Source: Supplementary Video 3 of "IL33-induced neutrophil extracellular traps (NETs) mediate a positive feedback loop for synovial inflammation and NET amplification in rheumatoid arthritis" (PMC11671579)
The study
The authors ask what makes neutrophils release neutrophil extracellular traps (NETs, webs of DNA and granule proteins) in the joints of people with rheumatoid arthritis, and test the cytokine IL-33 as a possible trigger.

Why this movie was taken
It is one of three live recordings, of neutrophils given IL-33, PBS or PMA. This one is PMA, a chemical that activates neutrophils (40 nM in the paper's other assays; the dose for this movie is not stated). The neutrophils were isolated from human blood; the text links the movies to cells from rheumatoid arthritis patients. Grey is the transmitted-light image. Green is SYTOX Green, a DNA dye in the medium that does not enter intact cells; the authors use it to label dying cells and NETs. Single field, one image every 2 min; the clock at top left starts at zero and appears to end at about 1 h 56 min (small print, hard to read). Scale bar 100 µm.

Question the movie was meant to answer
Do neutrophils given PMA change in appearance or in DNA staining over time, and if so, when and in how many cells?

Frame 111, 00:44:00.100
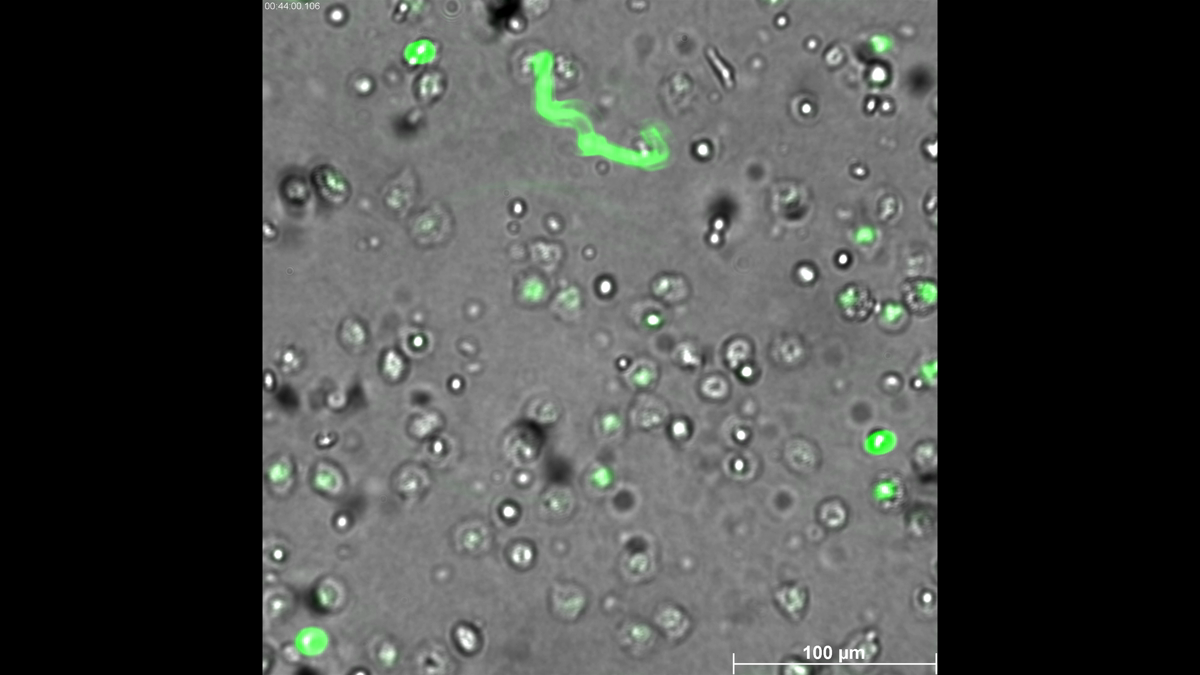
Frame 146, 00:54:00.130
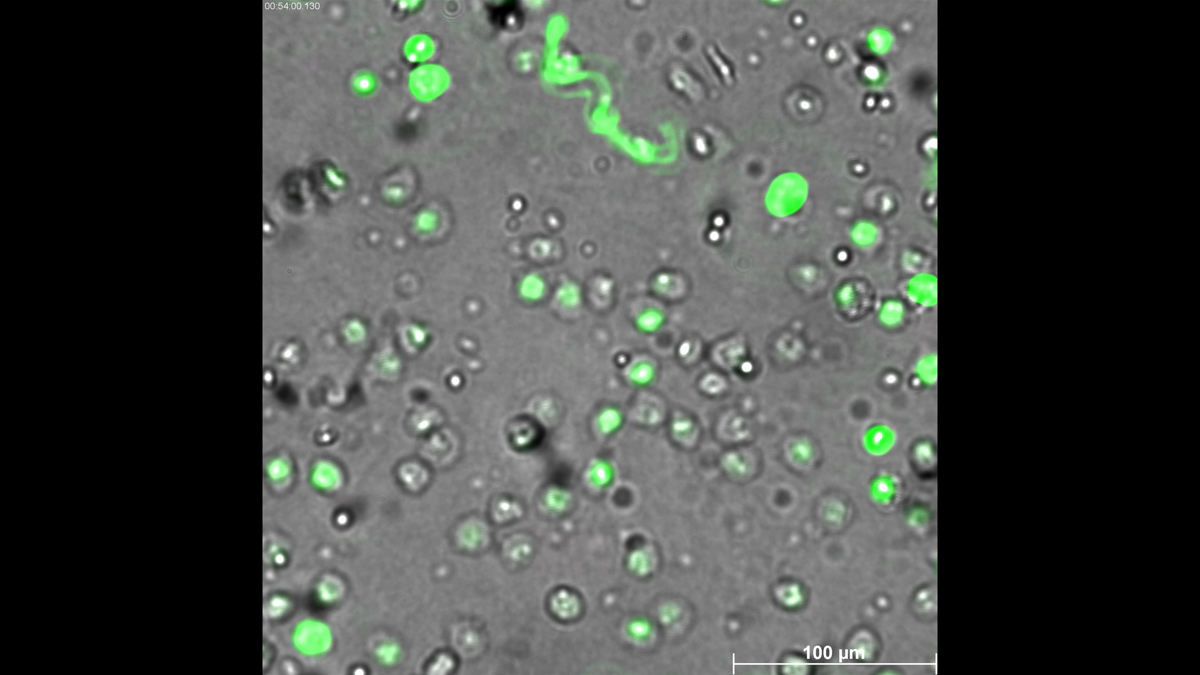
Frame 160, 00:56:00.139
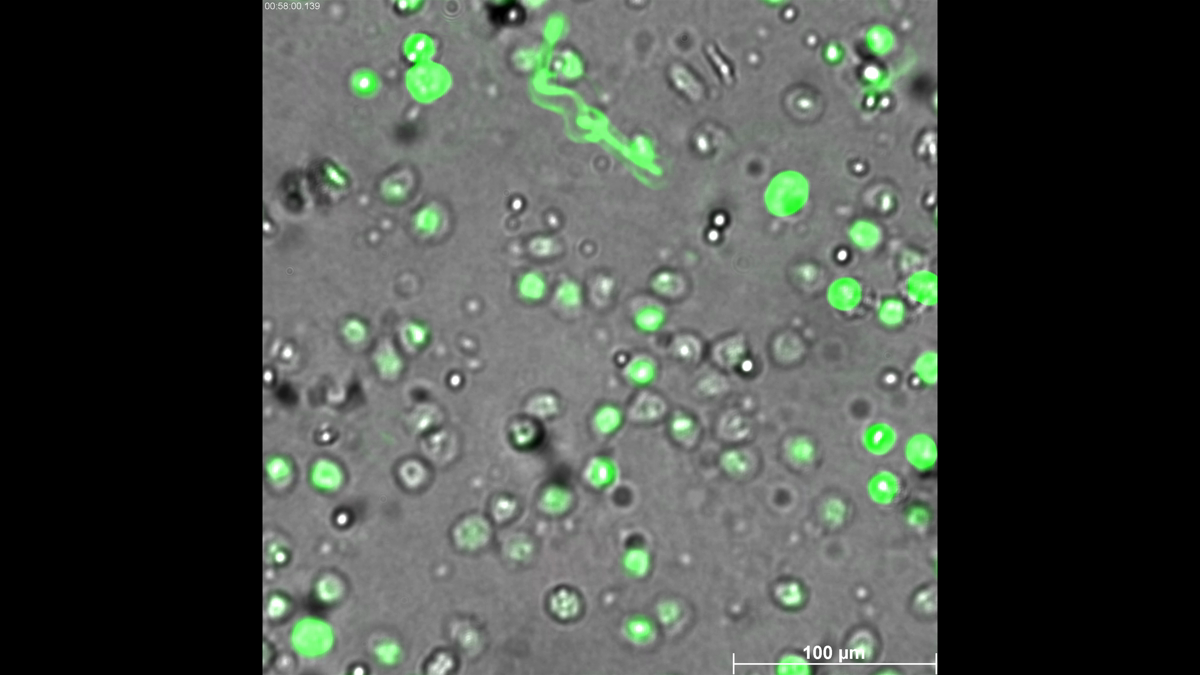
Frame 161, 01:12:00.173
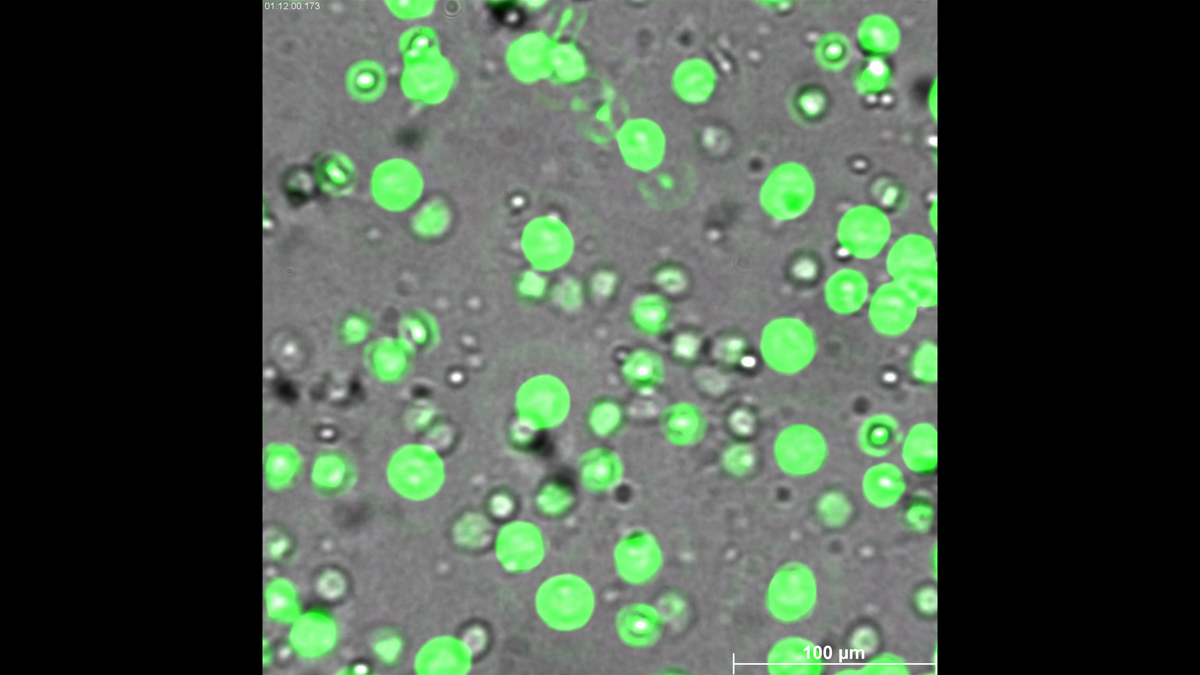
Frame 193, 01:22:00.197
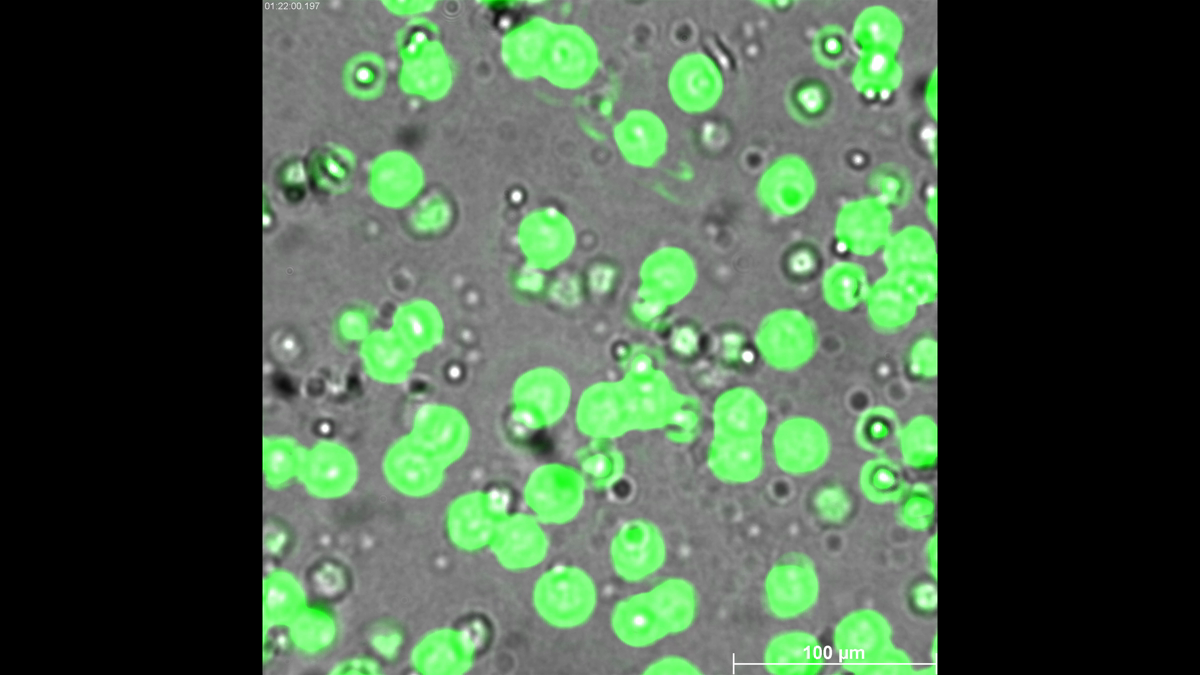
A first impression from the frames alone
Cells that leak first tend to swell last: early SYTOX-positive neutrophils stay compact while dark neighbours become chromatin clouds. Seen: in the central close-up, several cells with clear central SYTOX at 42-54 min are still compact at 72 min. Some convert only at 74-88 min and the upper-left group only by 102 min. Several neighbours that were dim or almost dark at 58 min are already smooth, full-size discs at 72 min. Established: in the usual PMA sequence, chromatin decondenses and its swelling breaks the plasma membrane. Inference: early leakage may be a different branch in which ions, proteases or energy are lost while chromatin is still condensed, so the final swelling is delayed. A cell that stays sealed could build decondensation and pressure and then rupture at once. The sample is small and the 58-72 min gap hides the order of events, but the inverse ordering is not in the background.

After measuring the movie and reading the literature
Early dye leak does not predict late swelling
When 64 PMA-treated neutrophils that had not yet swollen were followed one by one, those that took up DNA dye first were not the last to swell into DNA clouds; the impression comes from a few chosen cells in the centre and a 14-minute cut in the movie.

Neutrophils given PMA normally loosen their chromatin, swell it to the membrane and burst. The first reader proposed an inverse order: cells that admit SYTOX early stay compact and swell last, while dark neighbours go first. The test this needs, a per-cell correlation, came out against it. Tests of mechanism (membrane or live-DNA label, inhibitors, raw channels) cannot be run here.

The examples exist. Stained compact cells 50, 52, 65, 72 and 84 are not discs at 72 min, whereas 42, 69, 62, 85, 94 and 99, dim at 58 min, are. But dim cells 51, 63, 68, 20 and 90 swell at 102 min or later, and early-stained 40, 53 and 57 are discs by 72 min.

Of 65 tracked cells, 64 were unswollen at 58 min. Early signal and swelling time are unrelated: rho -0.07 and -0.05, interval -0.34 to 0.21. Onset time is unrelated too. Discs at 72 min: 7/27 bright, 7/24 dim; later conversion by 88 min 12/20 and 11/17. My seeds favoured stained cells, so I added 11 dark-selected ones: n=75, rho -0.13 to -0.14, p at least 0.23. A planted order of 0.4 is found 92% of the time, 0.3 only 65%, so a weak effect could hide.

Not every number is flat. The 7 never-swollen cells lean bright (4/27 against 1/24, p 0.35), which favours the finding without reaching significance. Looser swelling measures give the opposite order, early leakers earlier, rho to -0.40, though they favour bright cells.

Why it looked real: the clock jumps from 58 to 72 min, hiding the first wave; cells 5, 76, 87 and 16, bright early, end as a core and ring, perhaps dead early; and compact cells near more green gained less signal or dimmed (rho -0.45, n 32), suggesting halo processing.

Dim cells 49 and 61 become discs within about 2 min, and the paper's 60-min still shows a disc at cell 99's position. This fits, but does not prove, unseen swelling behind an intact membrane, the sequence in Neubert 2018. Dim cells did jump more abruptly than bright ones (9/11 against 1/12), but bright cells were already near the threshold, so I do not rely on it.

The paper does not analyse this; its IL-33 and PBS movies have too few swelling cells. In this one field the ordering is not real.

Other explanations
1. Early-leak branch that delays swelling (the finding). For: individual cells 50, 52, 65; never-swollen cells lean bright (p 0.19-0.35). Against: no relation in 64 or 75 cells; early-stained 40, 53, 57 swell early. About 7% as a weak or subset effect.
2. Opposite order: early leakers swell earlier. For: annulus rho to -0.40, -0.31 in one subset. Against: strict measure null; loose thresholds favour bright cells mechanically. About 15-20%, and it also refutes the finding.
3. A few cells dead early. For: 5, 76, 87 and 16 are very bright by 42-58 min and end as a bright core with a ring. Against: 105, equally bright at 42 min, is scored as a disc by 72 min; cores are saturated, so some 'never' scores are measurement failures. Likely for these 3-4 cells only; not tested.
4. Display processing. For: rings around bright objects; signal change of still-compact cells from 58 to 72 min falls with neighbouring green, rho -0.45, p 0.009, n 32, 5 cells dim. Fits halo subtraction; processing is not documented in the Methods passages read. Contributes, cannot account for conversion times.
5. Focal height or cell type. Cannot be tested here.

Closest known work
Nearest: PMC6138659 (Neubert 2018, opened, passages): single human neutrophils, 100 nM PMA; chromatin expands inside the cell from 56 min, is maximal at 82 min, membrane ruptures at 116 min (n=139). Same: slow internal phase then late release. Differs: it follows chromatin and membrane; the passages read do not correlate leak onset with swelling.
PMC5529471 (opened): live SYTOX Green imaging separating compact permeable cells (35-68 µm2) from NETs (over 68 µm2). Same two states; no per-cell order in the passages read.
PMC5423591 (opened): ionomycin makes membranes porous within 15 min before slow DNA loss; with PMA nuclear swelling is first. Different stimulus.
PMC10418979 and PMC3540390 (opened): staged swelling; weaker DNA-dye staining on decondensation; fixed cells.
PMC7132277 (Thiam 2020): could not be opened, a lead only.
Left as new: nothing that survives; only an unconfirmed null on leak order.

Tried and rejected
Radius cut-offs 20-26 px; early signal at 42, 50 and 58 min; onset thresholds 15-60; central-only and still-compact subsets; annulus measure; 11 extra dark-selected cells; never-swollen cells against the rest. None gave a significant late-swelling trend for early leakers. One-step jump size was significant but rejected for threshold, merging and saturation bias. IL-33 and PBS movies have too few events.

